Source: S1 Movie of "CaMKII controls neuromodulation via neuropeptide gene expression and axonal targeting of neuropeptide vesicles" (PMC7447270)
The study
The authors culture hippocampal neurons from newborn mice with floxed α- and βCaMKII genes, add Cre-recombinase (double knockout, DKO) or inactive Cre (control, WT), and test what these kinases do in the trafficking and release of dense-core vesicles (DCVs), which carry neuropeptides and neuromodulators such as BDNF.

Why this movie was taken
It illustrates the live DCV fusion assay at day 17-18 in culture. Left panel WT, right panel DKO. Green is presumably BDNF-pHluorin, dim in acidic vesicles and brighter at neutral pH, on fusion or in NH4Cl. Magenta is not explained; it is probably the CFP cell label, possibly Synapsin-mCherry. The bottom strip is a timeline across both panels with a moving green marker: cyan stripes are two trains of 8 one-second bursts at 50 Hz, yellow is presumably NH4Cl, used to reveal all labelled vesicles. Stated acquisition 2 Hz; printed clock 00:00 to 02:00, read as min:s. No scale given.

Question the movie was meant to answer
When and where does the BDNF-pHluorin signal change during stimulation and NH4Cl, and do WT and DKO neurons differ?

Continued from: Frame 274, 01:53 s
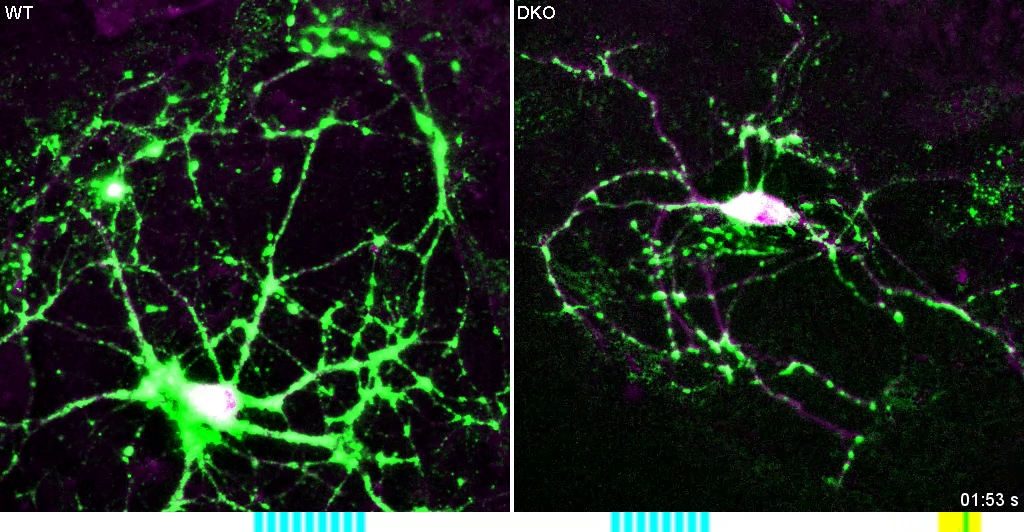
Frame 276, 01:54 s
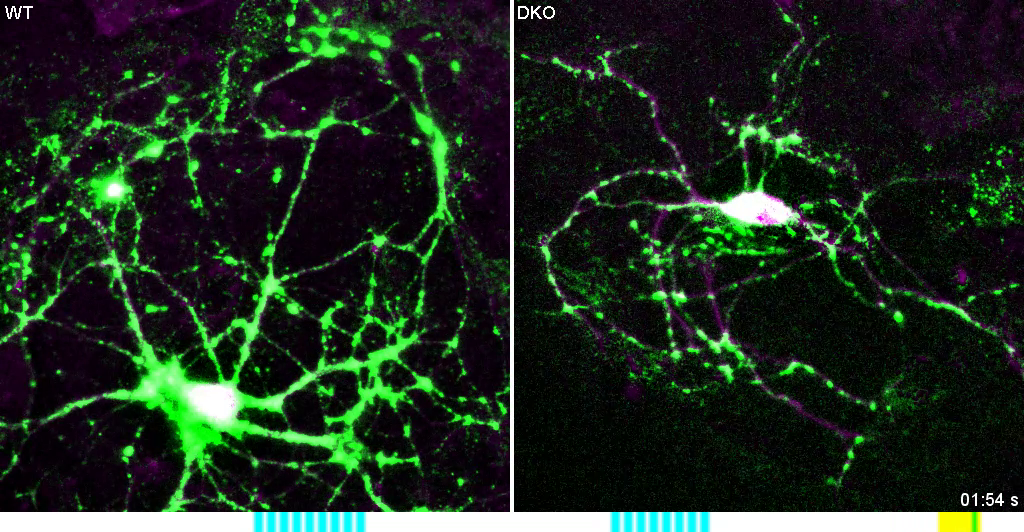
Both neurons have almost finished unmasking: ammonia has probably neutralised most of the acidic compartments it can reach, although fine neurites still gain about 6% in WT and 8% in DKO over this second while holding their positions. The WT soma gains most visibly, as its last unlit edge fills with BDNF-pHluorin. Because the soma is now saturated almost throughout, it can no longer report any further rise in its organelles. The DKO soma keeps a small patch with little BDNF-pHluorin, perhaps a region poor in cargo-bearing compartments.

The rounded body beside the upper WT branch keeps spreading its glow, by about a tenth in area, at a slowing pace like that of the soma. This supports a thick body full of slowly neutralising or stacked acidic compartments.

The distant cluster beside the DKO cell brightens further and looks more finely speckled while nearby neurites stay fixed, so a few more acidic compartments are probably becoming visible. The near-plateau keeps the apparent difference in labelled pool, but does not measure the fraction released.

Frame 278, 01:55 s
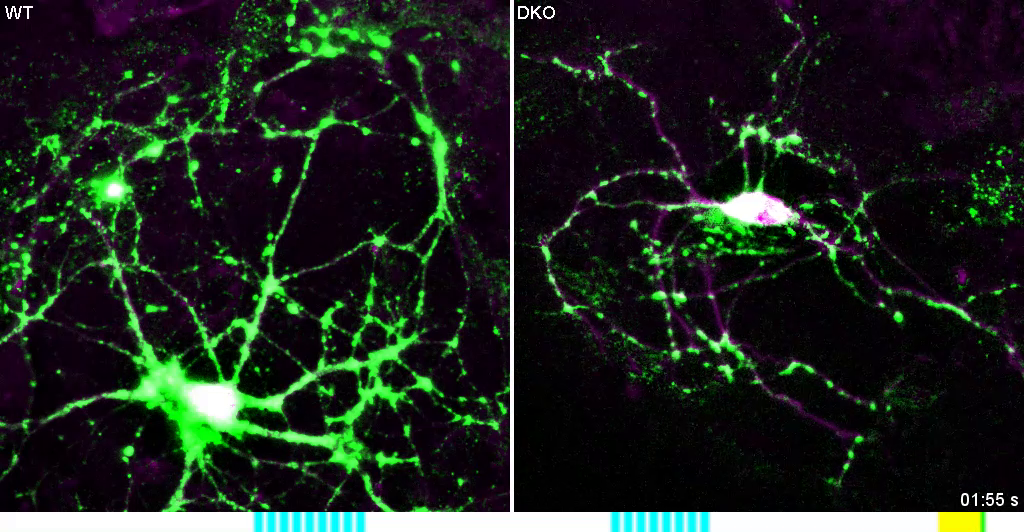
Both neurons pass their peak of unmasking at about 115 s, as the marked NH4Cl period ends, and begin to reverse together. As washout begins, ammonia should leave the vesicles and strand protons inside, while the proton pump keeps acidifying, so BDNF-pHluorin should quench again. By this frame fine neurites have lost roughly 7% of their signal in WT and 14% in DKO, measured above the local background, while strong spots stay lit in place. In the DKO cell, thin branches and the faint meshes dim and the dark patch in the soma looks a little larger.

The diffuse background that rose with NH4Cl onset falls at the same time, most obviously in the DKO panel and less in WT. It therefore follows the solution rather than being only a display change, as I suggested, and part of the dimming of the meshes belongs to it.

The WT loss is hard to see because its soma and thick dendrites are saturated. Both cells turn in the same half second, so the start of requenching shows no delay that could be put down to CaMKII.

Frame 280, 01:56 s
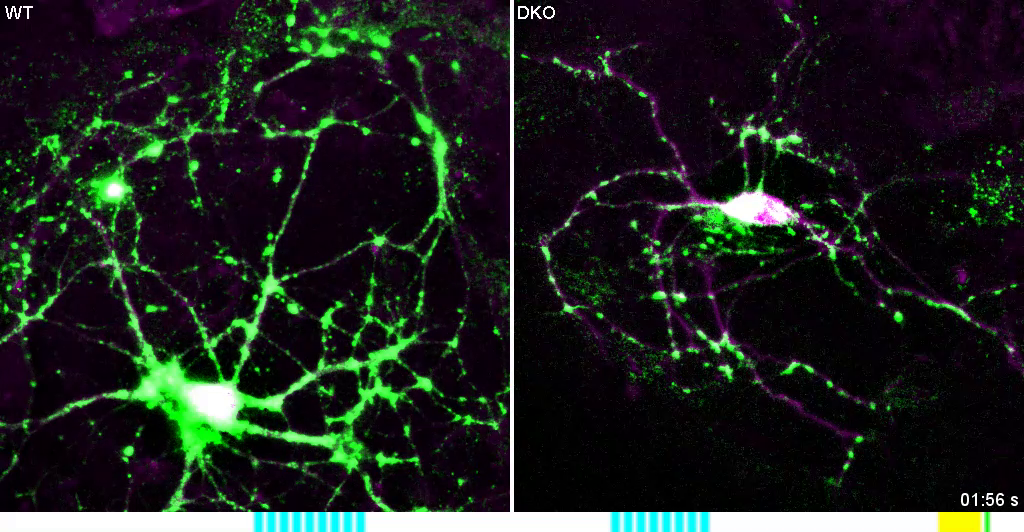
Both neurons are now clearly reversing the unmasking. As ammonia washes out, vesicles that never fused should reacidify, pumped by the V-ATPase, and quench BDNF-pHluorin again. The DKO soma's dark patch extends over more of the cell body, and spots beneath the soma and along thin neurites shrink in place. The background darkens a little further, but fine neurites fall to about two thirds of their peak even above that background, so the case for reacidification is stronger than in my last note.

The WT cell follows closely, its fine neurites at almost four fifths of their peak: they thin and separate into beads, the dendritic network beside the soma narrows slightly, and tiny unlit specks appear at the soma's edge. Its core is still saturated, so most of any loss there stays hidden. It trails the DKO cell by less than half a second, which slightly slower solution exchange or a larger saturated pool could explain without any CaMKII effect.

Spots fade without moving away, so quenching fits better than vesicle transport or cargo loss. Bleaching alone is unlikely to start so abruptly.

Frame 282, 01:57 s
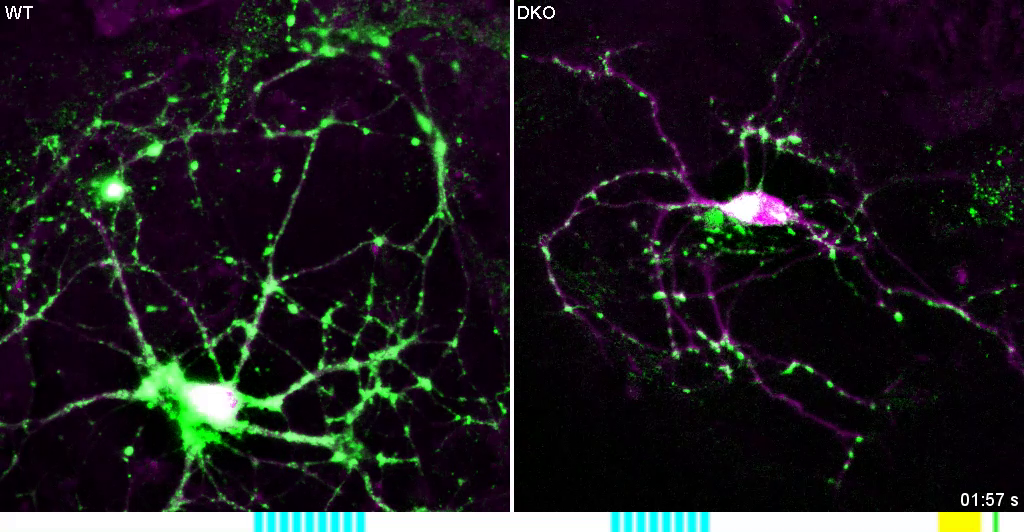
Both neurons are now strongly requenching their vesicle stores, nearly in step: fine neurites fall to about half of their peak in WT and to just over 40% in DKO. As ammonia leaves, it strands protons in the lumen, and with V-ATPase pumping this probably reacidifies closed vesicles within seconds. WT dendrites lose BDNF-pHluorin step by step over this second, so the cell label shows again between spots, and thin branches break into fainter beads. The specks at the WT soma's edge merge into a small unlit patch.

That patch lies on the side of the soma that filled last, so it probably holds the least labelled cargo and drops below saturation first, rather than acidifying faster. The DKO soma's patch widens too, and the meshes and spots beneath it fade.

The bright site beside a DKO neurite, already lit before NH4Cl, stays strong, as expected for surface cargo or an open vesicle that cannot reacidify, although it sits at the display ceiling. Other bright spots also remain, so the fused and closed pools are not yet separated. Differences in starting brightness still prevent comparing reacidification rates between genotypes.

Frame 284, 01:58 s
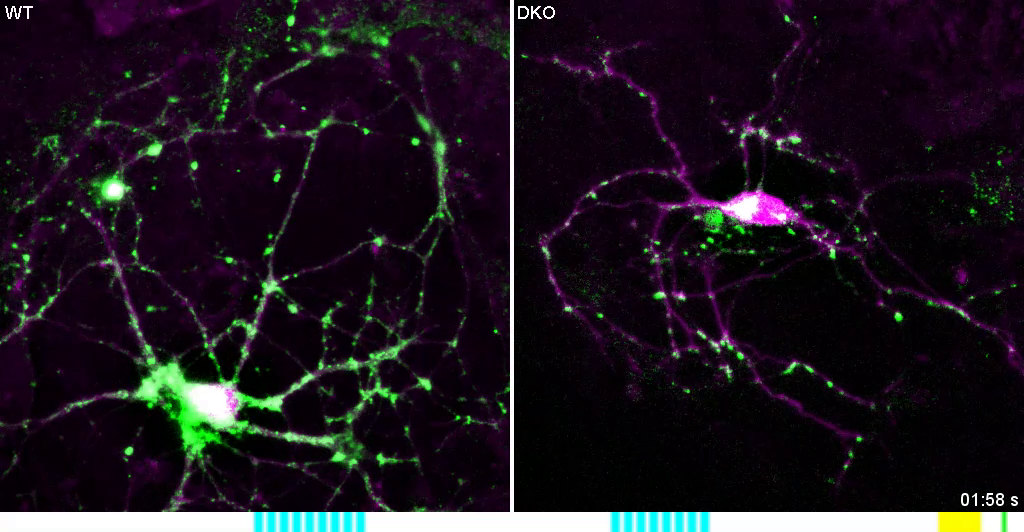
Both neurons keep requenching their vesicle stores, at a slower pace than NH4Cl unmasked them. In fine WT neurites most of the rise took under a second, whereas the signal took about 2 s from its peak to fall by half and is now near 30%; DKO neurites are near 25%. Ammonia washout probably limits the rate, with lumenal buffering and proton pumping contributing, although saturation also delays the visible fall.

In the WT cell, the unlit soma patch grows, and dendrites lose more BDNF-pHluorin between spots, exposing the cell label. The glow around the rounded body by the upper branch shrinks too, which again favours a stack of acidic compartments there.

In the DKO cell, the soma loses more signal and the distant side cluster fades in place. That cluster therefore probably holds acidifying compartments rather than debris, either vesicles in fine processes or endolysosomes of a glial cell that took up cargo. The bright site beside a neurite and parts of the lower-branch row stay lit, though slow requenching of cargo-rich vesicles could also explain this. Both genotypes visibly reacidify without an obvious need for α or β CaMKII.

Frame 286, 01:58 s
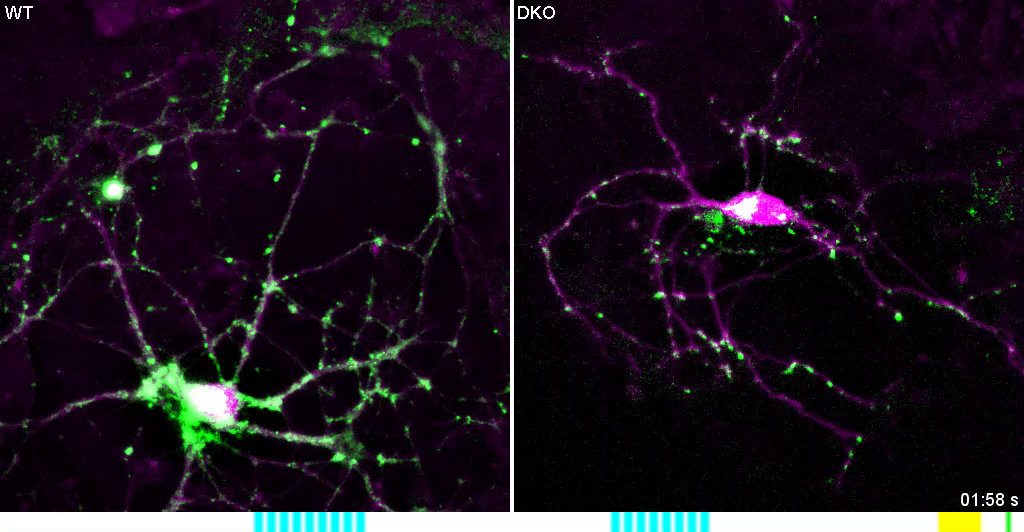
Both neurons continue to requench their vesicle stores in place, probably because ammonia is still washing out while the V-ATPase restores acidity in vesicles that never fused. The unlit patch in the WT soma enlarges, and the proximal dendrites lose more BDNF-pHluorin. The mass beside the soma, which had looked solid, opens into a mesh with dark gaps. Because much of it carries little cytosolic label, it probably consists of packed thin processes, perhaps axons, rather than one thick dendrite.

In the DKO cell, a rounded granular patch just beneath the soma shrinks to scattered specks, and the distant side cluster fades further. Both therefore behave like closed acidic compartments. The lower-branch row dims slowly, and the bright site beside a neurite stays at the display ceiling, so contrast is growing between requenching cargo and cargo that may be exposed at the surface. Saturation still hides the WT soma's core, so rates cannot be compared between genotypes.

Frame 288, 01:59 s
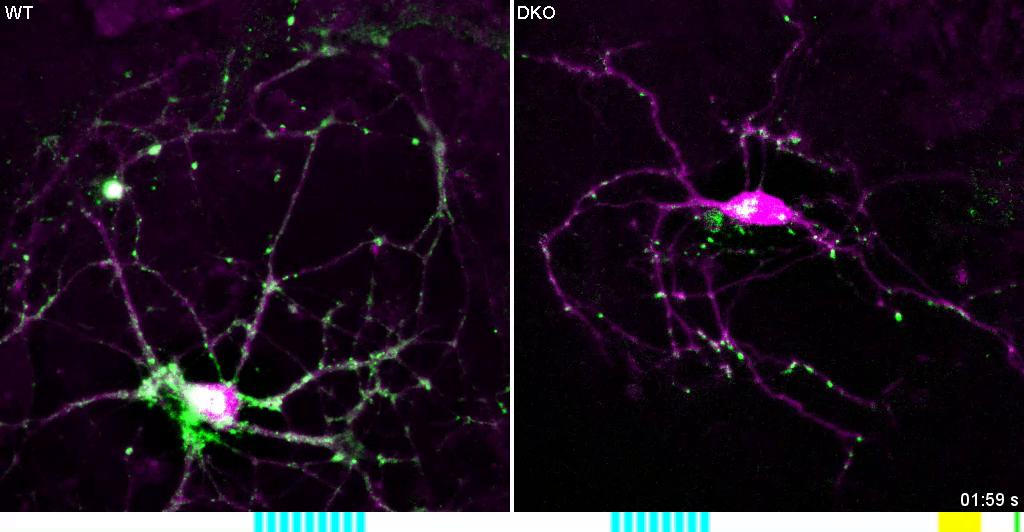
Both neurons keep requenching their vesicle stores up to nearly the end of the recording, and reacidification now reaches the best-filled parts of the cell bodies. In the DKO soma, the solid BDNF-pHluorin area breaks into grains clustered on one side. This fits the Golgi, new vesicles or endolysosomes losing their ammonia, with the most cargo-rich compartments staying visible longest. The distant side cluster has almost gone.

In the WT cell, the unlit patch spreads further into the soma, and the first tiny gaps open within its core, so saturation is beginning to lift there. The dendrites and the mesh beside the soma dim over both half-second steps without moving, again favouring proton trapping over transport.

In both cells a split is emerging. Most sites that never lit during firing have fallen close to dark, whereas sites already lit before NH4Cl, such as the bright one beside a DKO neurite and much of the lower-branch row, remain at or above their earlier level. That is consistent with cargo that cannot reacidify. It is not proof, because these sites were also among the brightest in NH4Cl, and in WT many sit over dense, still fading dendrites. Fine neurites of both cells have lost about 85% of their signal, so this late phase shows no clear genotype difference in reacidification.

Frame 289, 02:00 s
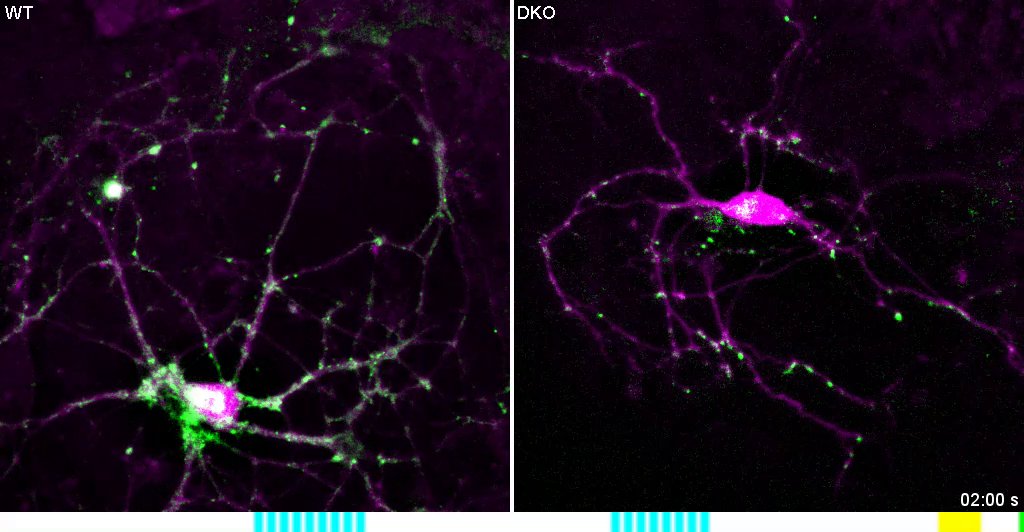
Both neurons are still requenching their vesicle stores as the recording ends, so reacidification remains incomplete. In the WT soma, BDNF-pHluorin retreats further from the side that filled last, and the small gaps in its core widen slightly. They may mark the nucleus, reviving that earlier idea, or just a cargo-poor area. The dendrites and the mesh beside the soma thin in place, as expected if ammonia is leaving closed vesicles. In the DKO cell, the granular patch beneath the soma and the remnants of the side cluster fade further, while the bright site beside a neurite persists, consistent with cargo that cannot reacidify.

Overall, both neurons fused vesicles during each train and kept large unfused stores. Across both trains the DKO cell lit about 170 sites against 225 in WT, roughly three quarters, but its neurites lit only about a third of the WT area in NH4Cl. The smaller labelled pool could therefore account for the lower release, and nothing here suggests that each remaining DKO vesicle fuses less readily. Differing display scales, merged and saturated WT vesicles and variation between neurons keep this a hint. In other hippocampal neurons only about 6% of the pool fuses under such stimulation (PMC6187028), so a firm answer requires vesicle counts across many neurons.

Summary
Hippocampal neurons store neuromodulators in acidic dense-core vesicles, where BDNF-pHluorin is quenched. Firing probably raises calcium, which triggers fusion; the lumen neutralises and the cargo lights up. Both neurons showed almost no fusion at rest (0-30 s), although one small carrier moved along a thin DKO neurite from about 21 s. The resting signal appears to have been subtracted and the cell label is a still image, so the movie reports changes only. During the first burst train (about 30-43 s), spots appeared along neurites and around the soma. WT lit about half of its sites by 33 s and then slowed; DKO began with fewer and added them steadily to about 41 s. Many then faded in place, by cargo dispersal or resealing, with some bleaching possible. The second train (about 72-83 s) added new sites and rebrightened about three quarters of the old ones, and similar fading followed in both. Presumed NH4Cl then unmasked vesicles that had not fused, from about 110 s in DKO and just under 2 s later in WT, a lag probably set by solution arrival. Fine neurites gained most of their signal within 1-3 s and kept rising slowly to about 115 s. Both cells then dimmed in place, losing half their fine-neurite signal in about 2 s, as ammonia probably washed out and vesicles reacidified, still incompletely at 120 s.

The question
The movie answers this partly. It shows clearly when and where the signal changes: it is nearly absent at 00:00, appears as discrete spots on neurites and around the soma during both trains (00:45, 01:15), and spreads through neurites and soma in NH4Cl (01:50-01:54). The neurons also differ: DKO shows fewer evoked spots (01:15), about three quarters of the WT sites over both trains, and a much smaller labelled pool (01:52), about a third of the WT neurite area. DKO still secretes, so α and β CaMKII are not indispensable for evoked fusion. The smaller pool could account for its lower release, and the movie gives no sign that its remaining vesicles fuse less readily. That stays unproven, because saturation hides WT vesicle counts, display scaling differs, and there is one cell per genotype.

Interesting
1. About three quarters of first-train sites rebrightened in the second train, in both cells. Vesicles may reseal and reopen, or new ones may fuse at preferred sites. I am confident of the rebrightening, unsure of the cause. Brief acid pulses between trains, which quench only exposed cargo, plus single-vesicle tracking could separate these.

2. Sites lit before NH4Cl, such as the bright one beside a DKO neurite, mostly stayed lit through washout while most never-fused sites requenched. Cargo may remain tethered at the surface. I am moderately sure, since cargo-rich vesicles could requench slowly and the brightest site sat at the display ceiling. Surface anti-GFP labelling without permeabilisation, or acid quenching, would test this.

3. Fusion was front-loaded in the WT cell but nearly even through the first train in the DKO cell. Fewer vesicles may be recruited per burst without CaMKII, or the share of dendritic fusion, which is early in other hippocampal neurons (PMC6187028), may be smaller. I am fairly sure of the timing in these two cells, unsure that it is a genotype effect. Onset curves from many neurons, with axons and dendrites labelled, would test it.

